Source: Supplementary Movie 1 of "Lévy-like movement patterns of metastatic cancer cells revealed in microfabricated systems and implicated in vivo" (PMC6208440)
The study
The authors film cancer cells of high and low metastatic potential (breast, prostate, melanoma) on narrow adhesive lines, where movement is close to one-dimensional, and analyse the statistics of their trajectories. A step is the distance or time a cell travels one way before it reverses.

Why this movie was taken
It is the example for untreated MDA-MB-231, a highly invasive human basal breast cancer line; a companion movie shows the poorly invasive MCF-7 line. Single panel, greyscale phase contrast (10x, 0.25 NA), no fluorescent marker. The lighter horizontal band is the transparent glass track, 20 µm wide, coated with laminin or laminin 5 (which one is not stated for this movie). The dark regions above and below are gold with a coating that resists cell adhesion. No chemoattractant gradient is applied. Movie length 13 h, 260 frames; the methods give 3 min intervals. No clock or scale bar is visible in the frames supplied; the track width can serve as scale.

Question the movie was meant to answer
How do these cells move along the track over hours, in direction, step length and reversals?

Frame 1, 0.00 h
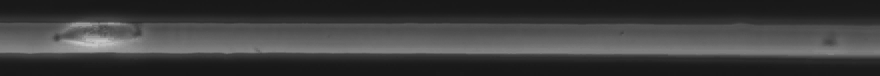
A single MDA-MB-231 cell sits on a laminin-coated strip about as wide as the cell itself, so its choices are reduced to advancing, pausing or turning back. In mesenchymal cells like this one, Rac- and Arp2/3-driven actin polymerization is known to push a lamellipodium forward, integrins grip the coating (probably laminin-binding ones such as α3β1 and α6β4, both studied in this line; PMC8284828, PMC2694164), and RhoA-driven myosin II contraction pulls the rear free. Front and rear programmes inhibit each other, so polarity can hold for hours; reversal requires the old front to lose dominance and the opposite end to take over. With no chemoattractant gradient, any lasting direction should come mainly from that internal polarity, and the experiment asks how long each run persists before it flips.

At the start the cell is already attached, elongated along the track and visibly asymmetric, roughly 57 µm from tip to tip. The end facing the open track carries a dense, curved rim, probably a lamellipodium, while the other tapers to a small knob, so a front and a tail can be guessed before any movement. The bright phase along its body suggests a thick central region, probably around the nucleus, but the nucleus is not resolved. Several hundred micrometres of track lie open ahead, with no other obvious cell to collide with.

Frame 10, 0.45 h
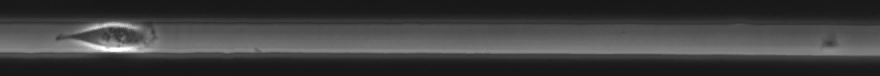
The cell is already polarized toward the open track, but its rear is not a passive tail. The leading end carries a dense, curved rim that spreads across much of the track and changes shape from frame to frame, as expected of a ruffling lamellipodium built by Arp2/3-branched actin. The front gains about 10 µm, roughly 20 µm/h, and the thick cell body shifts forward with it.

The rear behaves differently: it withdraws about 8 µm in the first 0.15 h, wavers as a faint thin process, then by 0.45 h reaches back to its starting place and ends in a dense knob. A thin end that was briefly hard to see could explain part of this, but renewed gripping at the old position suggests a weak rear protrusion competing with the front. The cell ends as a teardrop about 65 µm long, probably stretched between front traction and rear adhesion. No reversal has occurred.

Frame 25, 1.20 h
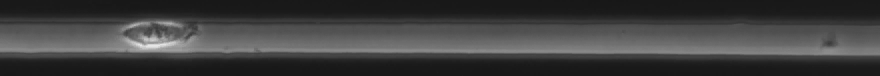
The rear now lets go, completing the cell's first full cycle of stretch and recoil, and then twice reaches back again. Until 0.60 h the knobbed tail holds its place while the front keeps advancing, drawing the cell out to nearly 70 µm. The tail then retracts about 30 µm in 0.15 h, leaving a rounded cone and a cell about 42 µm long. Abrupt shortening after a stall fits an adhesive tail under tension, probably freed by myosin II contraction and loss of integrin adhesions.

By 0.85 h, within minutes of this recoil, the rear has extended a short, knob-ended process about 6 µm back over vacated track. It is withdrawn by 0.95 h, another of similar length appears at 1.05 h, and that too is gone by 1.20 h. Tension cannot push a tail backward, so these are probably small actin-driven protrusions, and the rear is both a sticky tail and a weak rival front.

The front gains nearly 30 µm, about 36 µm/h, without slowing for the rear or surging after recoil. Its ruffling rim shrinks from a broad arc to a compact lobe along one track edge, yet still leads.

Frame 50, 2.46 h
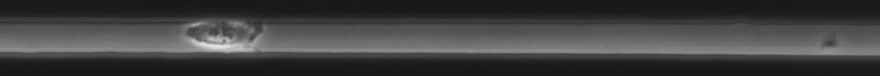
The cell repeats its cycle without reversing, but its rear oscillates instead of simply holding on. Between 1.20 and 1.30 h the rear sends a knob-ended process about 11 µm back, withdraws it by 1.46 h, and from 1.66 to 1.81 h extends another thin one about 9 µm back. With the front still advancing, the cell reaches about 70 µm. The rear then recoils about 35 µm between 1.86 and 2.26 h, slipping first and fastest after 2.06 h, which suggests that adhesions give way progressively under myosin-driven tension. At 2.31–2.36 h the blunt rear frays and creeps back about 4 µm before following again.

The front gains about 43 µm at a nearly constant 30–35 µm/h through all of this, so neither the tension of stretching nor the rear's protrusions measurably cost it speed. Its ruffling rim fades to a small patch near one track edge at 1.81 h, as the rear process reaches its full length, then spreads back across the front. That coincidence could reflect competition between the ends for actin factors, but one instance proves little. In other MDA-MB-231 cells on lanes, a steadily moving front with an oscillating back protrusion is a recognised state of motion (PMC11062138).

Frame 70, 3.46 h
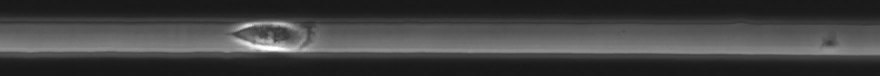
The cell runs through another cycle of stretch and recoil on the same unreversed run, and again the rear adds to the stretch by reaching backward. The tail keeps roughly its place until 2.91 h, making only small, brief pokes and a flared tip at 2.81 h. By 3.05 h it has sent a thin process about 10 µm back, tipped by a small knob. Tension alone cannot push a tail backward, so this is probably an actin-driven rear protrusion that then grips. The body tapers behind the advancing granular region, and the cell lengthens from about 50 to 75 µm, its longest so far. Such rear activity fails to capture the cell: the ruffling front gains about 34 µm at a nearly constant rate.

The rear then retracts about 32 µm over 0.3 h, near 100 µm/h, leaving a 55 µm teardrop. This withdrawal continues across successive frames, suggesting ongoing myosin II contraction and adhesion release, probably more than one elastic snap.

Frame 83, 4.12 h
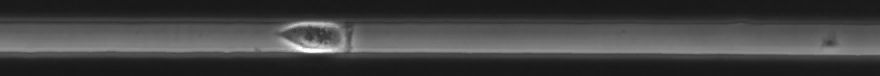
The cell keeps its direction but changes its gait: the rear now travels with the front instead of anchoring and snapping. The front advances about 25 µm at a steady 35–40 µm/h. The tail first finishes its recoil, covering nearly 10 µm in 0.1 h, then follows in smaller steps, holding the cell at about 44–50 µm with no long tail. Rear adhesions are probably turning over about as fast as new ones form in front, perhaps because the compact rear has less grip to break. Stretch and recoil is therefore not required for the run. MDA-MB-231 cells on other lanes also switch spontaneously between an oscillating-back gait and a steady-length one (PMC11062138).

The ruffling lamellipodium spans most of the track and ends as a nearly straight band across it, consistent with protrusion supported across the full front. A small dark speck emerges behind the rear at one track edge, but it was lying there from the start, so the cell has crawled over debris and shed nothing. By 4.12 h the rear has paused and become pointed again, possibly starting another stretch.

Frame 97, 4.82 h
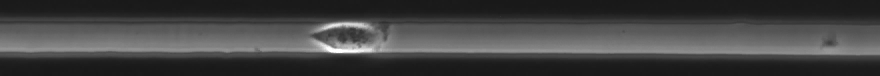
The cell's rear twice behaves briefly like a second front, but it loses each time and the run continues. The pointed rear of 4.12 h first advances about 9 µm within 0.1 h. At 4.32–4.37 h it sends a thin process about 6 µm back, withdrawn by 4.42 h. At 4.47 h the rear is a short, clean cone; by 4.57 h a process reaches about 12 µm back over track it had just vacated, ending in a thin, flared tip. Passive tension cannot extend a tail backward, so this is probably a small actin-driven lamellipodium. The fan shrinks to a dense knob by 4.72 h and is gone by 4.82 h, probably through failed adhesion, myosin II contraction, or both.

The leading lamellipodium continues ruffling and gains about 23 µm, near 33 µm/h, with no clear slowing while the rear protrudes. Front dominance therefore suppresses the rear incompletely, yet recovers quickly. The cell ends again near 50 µm.

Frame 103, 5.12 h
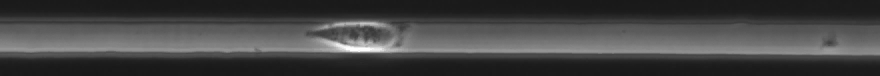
The cell's rear makes another bid to act as a front, and again the leading lamellipodium keeps control. The rear first creeps forward about 4 µm as a smooth cone. Between 4.92 and 5.02 h it sends a thin process about 9 µm back over vacated track, ending in a small flared tip. As at 4.57 h, this probably reflects local actin assembly, since tension alone cannot extend a tail backward. The tip then shrinks and retreats about 3 µm by 5.12 h, but a tapered tail remains, so this attempt is not fully cleared.

The leading rim narrows toward one track edge at 5.02 h and then spreads again, yet still gains about 13 µm, near 40 µm/h. With both ends extending, the cell lengthens from about 52 to 67 µm. Its halo dims as it elongates, suggesting a flatter body. As in the earlier stretches, the rear contributes: between 4.92 and 5.02 h it accounts for most of the lengthening. Three attempts within an hour make the rear look recurrently excitable, but there is not yet a reversal.

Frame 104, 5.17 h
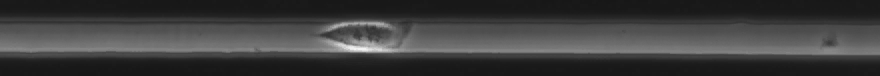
The cell's rear process thins to a thread while the established front keeps control of the run. In one 3 min interval the dark rear taper draws in by about 9 µm to a sharp cone and the flared end is no longer seen, but a faint, thin trace still reaches back to within about 3 µm of the old tip. The image also turns paler and softer at this frame, so the process may have thinned more than it has withdrawn; whether its adhesions have failed cannot be judged from this interval.

Meanwhile the leading lamellipodium spreads from a patchy rim at one track edge into a slanted band across most of the track, its foremost part gaining roughly 3 µm. Its renewed breadth as the rear weakens fits competition between the two ends for actin-assembly or signalling factors, but one interval cannot show that either caused the other. The cell measures about 59 µm to the cone, or 65 µm to the end of the thread, and has not reversed.

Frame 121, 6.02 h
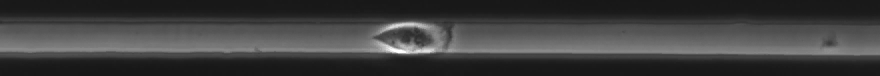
The cell's rear process is still there, grips, and only then loses completely. By 5.22 h it again reaches back to where it had ended before 5.17 h, now with a distinct tip, and by 5.32 h it ends in a dense, flared knob about 12 µm behind the 5.17 h cone. So quick a return to the same place suggests that the process had mostly thinned and stayed attached, then refilled with actin, though fresh extension along an adhering fibre is possible.

The process barely yields through 5.47 h while the front advances, stretching the cell to about 79 µm. The rear then recoils about 37 µm by 5.72 h, near 150 µm/h, and slows to a stop by 5.87 h, fitting adhesion failure under myosin II tension. The cell shortens to about 45 µm and rounds up, then pokes a pointed tail about 4 µm back by 5.97 h.

The lamellipodium gains about 27 µm, near 32 µm/h, without stalling or surging. Repeated rear activity still has not reversed the run.

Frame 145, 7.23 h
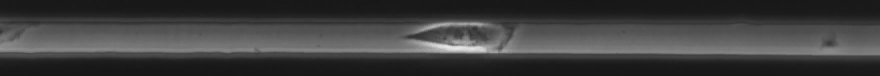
The cell's rear makes a broader bid to act as a front, and the run survives it again. The pointed tail of 6.02 h first withdraws about 10 µm, leaving a rounded end at 6.12 h. By 6.22 h that end has reopened as a blunt edge with a faint spread rim, while the leading ruffle is thin and broken, so the two ends look unusually alike. This fits competition for actin-assembly or signalling factors. The lamellipodium then rebuilds from one track edge into a slanted band, and the rear bid narrows to a small knob and then a thin process, ending by 6.53 h about 10 µm behind the rounded end of 6.12 h and holding there to about 6.9 h.

The front gains about 40 µm overall, near 33 µm/h, drawing the cell to about 80 µm. The rear then advances about 20 µm by 7.23 h, but a long taper remains, so release looks more gradual than earlier recoils.

A second cell is probably entering behind from about 6.1 h: a ruffling rim appears along one track edge and advances the same way, still over 200 µm from our cell's tail, too far for contact to affect it.

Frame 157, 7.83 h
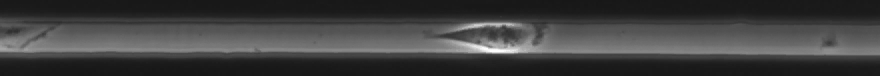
The cell completes the gradual release begun before 7.23 h, then its rear makes another bid to act as a front. The tail advances about 25 µm by 7.58 h in uneven steps with a short pause near 7.43 h, fitting adhesions that yield progressively under myosin II tension. The cell shortens to about 60 µm. Almost at once the rear turns: by 7.73 h a thin process with a small tip reaches about 13 µm back over vacated track, and by 7.83 h its tip has become a faint, flared patch, probably new actin-driven spreading.

The leading rim is faint and patchy as this process appears, much as at 5.02 and 6.22 h. That recurrence modestly supports competition between the ends, though the rim also thins at other times. The front still gains about 21 µm, near 35 µm/h, so this bid has not reversed the run.

The follower is now more clearly a cell: its ruffling front advances about 15 µm, more slowly than ours, so contact remains unlikely to matter.

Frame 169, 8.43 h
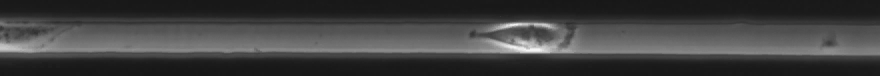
The cell's rear loses the bid begun at 7.83 h, snaps free, and almost at once starts another. The flared patch holds its place until 7.93 h, and the cell stretches to about 84 µm. The tail then slips in steps of a few micrometres, probably as adhesions fail one by one, before recoiling about 24 µm within a single 3 min interval, between 8.28 and 8.33 h. This late acceleration fits the last grip breaking under myosin II tension, leaving a smooth, blunt cone and a cell of about 55 µm. By the next frame, 8.38 h, a thin process already reaches roughly 12 µm back along the same line, and by 8.43 h its tip is a dense knob. Fresh actin assembly is likely, but so fast a return favours guidance by a retraction fibre too thin to see.

The front gains about 19 µm, near 31 µm/h. Its rim is thin while the rear withdraws and denser as the new process appears, which weakens the simple competition idea from 7.83 h. The follower, its granular body now visible, advances about 13 µm and falls further behind.

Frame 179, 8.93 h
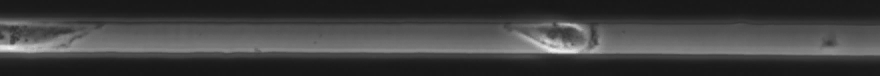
The cell's rear fails yet again as a second front, snaps free, and restarts within minutes. The knob-tipped process stays put until 8.53 h while the front draws the cell to about 75 µm. It then slips about 5 µm and recoils about 26 µm within one 3 min interval, 8.58 to 8.63 h, so at 500 µm/h or more, fitting the last adhesions breaking under myosin II tension. The rounded rear pokes out about 5 µm at 8.68–8.73 h and withdraws, leaving a cell of about 45 µm at 8.78 h. By 8.83 h a faint process extends back, and by 8.93 h it reaches about 11 µm and ends in a small knob.

This process hugs one track edge, whereas the old tail lay nearer mid-track. That weakens retraction-fibre guidance here and favours fresh actin assembly.

The front gains about 14 µm, near 28 µm/h, and its rim stays dense as the rear regrows, again arguing against simple competition. The run continues. The follower, near 30 µm/h, now keeps pace and remains over 250 µm behind.

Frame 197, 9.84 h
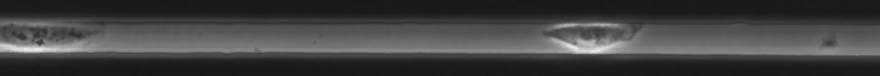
The cell's rear makes two new bids to act as a front after losing the old one, and the second coincides with a noticeable slowing of the leading edge. The knob-tipped process is withdrawn by 9.14 h. At 9.24–9.34 h a fresh process along the same track edge reaches about 8 µm back and is lost, leaving a cone by 9.39 h. By 9.54 h another reaches about 7 µm back with a dense knob, which by 9.69 h has spread into a broader flared end, probably through actin assembly and new adhesion. The cell stretches to about 79 µm before the rear recoils about 18 µm by 9.84 h.

The front advances near 40 µm/h until 9.39 h, only about 15 µm/h between 9.54 and 9.69 h as its rim thins, then near 40 µm/h during release. One brief slowdown could reflect competition for actin factors or drag from the gripping rear, but it tempers my earlier view that rear activity costs the front nothing.

The follower's front stalls, fluctuating by a few micrometres while its granular body catches up, so the gap widens.

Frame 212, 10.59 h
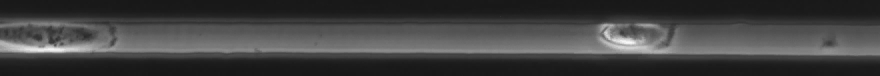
The cell's rear makes two more bids to act as a front, both fail, and the run continues. By 9.94 h a process ending in a dense knob reaches about 10 µm back over vacated track, probably by fresh actin assembly, and its end flares and holds until 10.09 h. The tail withdraws about 15 µm by 10.24 h, then re-extends about 5 µm and grips again, drawing the cell to about 81 µm, close to its longest so far, as the body narrows. The tail slips about 8 µm after 10.44 h and then recoils about 28 µm within one 3 min interval, 10.54 to 10.59 h, so at more than 500 µm/h, fitting sudden adhesion failure under myosin II tension. The cell ends compact, near 50 µm.

The front gains about 21 µm, near 28 µm/h. It quickens briefly during the first withdrawal but not the larger second one, so rear drag explains the 9.84 h slowdown only weakly. Its rim consolidates into a slanted band while the rear still grips, again against simple competition.

The follower resumes slowly, about 8 µm, its rim well defined.

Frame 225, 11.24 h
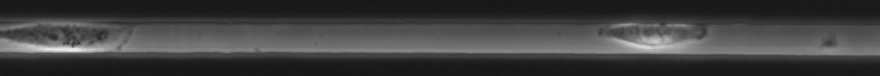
The cell's rear makes a broader, lower-amplitude bid to act as a front, then holds on, stretching the cell without reversing the run. Within 0.1 h of the last recoil the smooth rear cone opens into a wide, flat wedge, which creeps about 6 µm back over vacated track by 10.94 h; backward spreading again points to actin assembly. It gives back about that much by 10.99 h, then stays almost put, ending in a dense knob from 11.09 h that probably marks a ruffle or renewed grip. The dimming halo suggests the cell flattens as it lengthens from about 50 to 71 µm.

The front gains about 20 µm, but slows from roughly 37 µm/h to 20–25 µm/h after 10.94 h, as its slanted rim shrinks to a compact lobe. Rear drag could contribute, but narrower protrusion explains this equally well.

The follower's thin rim reaches about 15 µm forward along one edge by 11.04 h, then partly withdraws, while its granular body advances about 8 µm. It remains roughly 300 µm behind.

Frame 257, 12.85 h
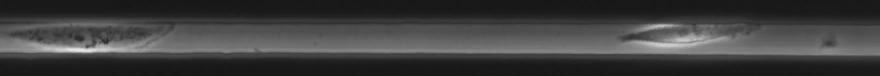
The cell comes closest yet to reversing: its rear builds a broad lamellipodium and its thick body actually backs up before the rear loses again. The knobbed rear first withdraws about 13 µm by 11.59 h, then returns over that track. By 11.80 h it has a flared edge, and by 12.05 h a thin rim spans most of the track behind a blunt body, probably through Arp2/3-driven actin assembly. Between about 11.8 and 12.2 h the granular body shifts roughly 6 µm toward this rim, its first clear backward movement, and by 12.60 h it has only regained its 11.7 h position.

The original front never retreats but narrows to a taper along one track edge, slowing from about 32 to 12 µm/h, while the cell stretches to about 94 µm, its longest. The two ends swapping shape is the strongest support so far for competition, which I discounted too readily earlier, although tension, or the slight kink in the edge where the tip slows, could contribute. In other MDA-MB-231 cells, long-lasting rear protrusions make reversal more likely (PMC11062138).

By 12.85 h the rear has withdrawn about 12 µm into a cone, probably through myosin II contraction and adhesion release, and body and front move forward again, the front near 30 µm/h.

The follower's slanted ruffling front gains about 24 µm, and its tapered tail is now in view; it remains nearly 300 µm behind.

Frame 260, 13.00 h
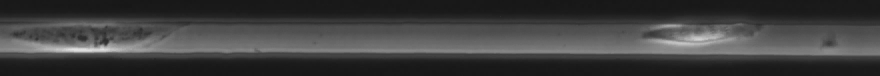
The cell ends the movie with its rear still giving way and its front still leading. The tail advances about 13 µm, fastest in the first few minutes and then more slowly, shortening the cell from about 91 to 79 µm. This fits grip lost under myosin II tension, with slower contraction following, and the brief lamellipodium behind has collapsed to a blunt cone. The thick body moves forward with the tail.

The front is nearly stationary along one track edge, so the recovery at 12.85 h did not last. Rear release does not immediately restore protrusion, which argues against simple drag or competition as the whole explanation.

The follower's thin rim extends about 10 µm along the same edge while its tail stays put, still nearly 300 µm behind.

Over 13 h the cell's front travels roughly 400 µm in one direction without retreating, and the body falters only once, backing up about 6 µm near 12 h. Scored by the front, this is a single step cut off by the recording; scored by the body, a long step of about 350 µm ends near 11.8 h and a very short reversal follows. One cell cannot give the step-length distribution.

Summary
This MDA-MB-231 cell migrates with one dominant front and a rear that alternately grips, snaps free and reaches back. Its polarity is visible at the start. The lamellipodium advances steadily, at about 33 µm/h to 9.84 h and about 24 µm/h afterwards. From the first half hour the rear extends back over vacated track about twenty times, by roughly 4–13 µm, and each time is pulled in again, except for a compact glide at 45–50 µm long around 3.6–4.2 h. Several recoils after 8 h cover 24–28 µm within one 3 min interval (8.33, 8.63, 10.59 h). Other MDA-MB-231 cells on lanes show the same gait, a nearly steady front with an oscillating back protrusion, and switch spontaneously into a steady-length one (PMC11062138). At 11.7–12.6 h the cell comes closest to reversing: the rear builds a broad lamellipodium, the front narrows and slows, the cell reaches about 94 µm, and its thick body backs up about 6 µm. The rear then collapses and the body moves on, but the front is nearly stationary at 13.00 h. A second cell follows from about 6.1 h, too far behind for contact.

The unlabelled movie shows no molecules. The study's companion movies fit a role for Arp2/3 (the cells given its inhibitor CK666 hardly move) and for myosin II (the blebbistatin-treated cell stays rounded, with no stretching tail, and runs steadily to the end of its track). Rac1 is less certain, since the Rac1-inhibited cell still makes a broad rim and long runs.

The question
The movie answers this partly. Direction is clear: the front travels about 400 µm one way in 13 h, averaging about 31 µm/h, and never retreats (0.00, 4.12, 6.02, 9.84 and 13.00 h). Whether there is a reversal depends on what is tracked. The cell body runs about 350 µm forward from 0.45 to 11.75 h, backs up about 6 µm by 12.2 h, regains its place by 12.6 h and continues; a tracker using the midpoint between the tips would also count many rear protrusions as brief backward steps. Either way the long run is cut off at its start by the recording, so its true length is unknown. For comparison, the Rac1-inhibited cell reverses fully: rims form at both ends, the cell stretches, and the old front lets go. Here the rear let go instead. The follower makes net progress the same way (9.84 to 13.00 h). One complete track and one partial track cannot give a step-length distribution or distinguish heavy-tailed from ordinary persistence. The companion MCF-7 cell stays almost in place, but two example cells are no statistical comparison.

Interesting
First, the rear often protrudes within minutes of recoil (0.85, 1.30, 7.73, 8.38, 8.83, 10.7 h). Falling tension, or freed membrane and actin, may briefly lift suppression there, and at 8.38 h a retraction fibre may guide the return. The recurrence is clear; the cause is a guess. Rac and RhoA biosensors, with local optogenetic activation at the rear, could test it and find the threshold for reversal, which the 12 h episode nearly reached.

Second, the front usually keeps its pace as the cell stretches and recoils (0.6–3.5 h), suggesting that protrusion is largely insulated from tail tension and rear protrusion, as reported for other cells on lanes (PMC11062138). I am moderately confident, because slowdowns occur at 9.6 and 12 h. Cutting the tail by laser, or graded myosin II inhibition, while measuring traction would test this.

Third, late slowing accompanies a front confined to one track edge, near a slight kink in that edge, and the follower's rim hugs the same edge (13.00 h). Uneven laminin or edge shape could guide or limit protrusion, or internal polarity could be weakening. Confidence is low with two cells; imaging labelled laminin and many longer tracks would separate these.

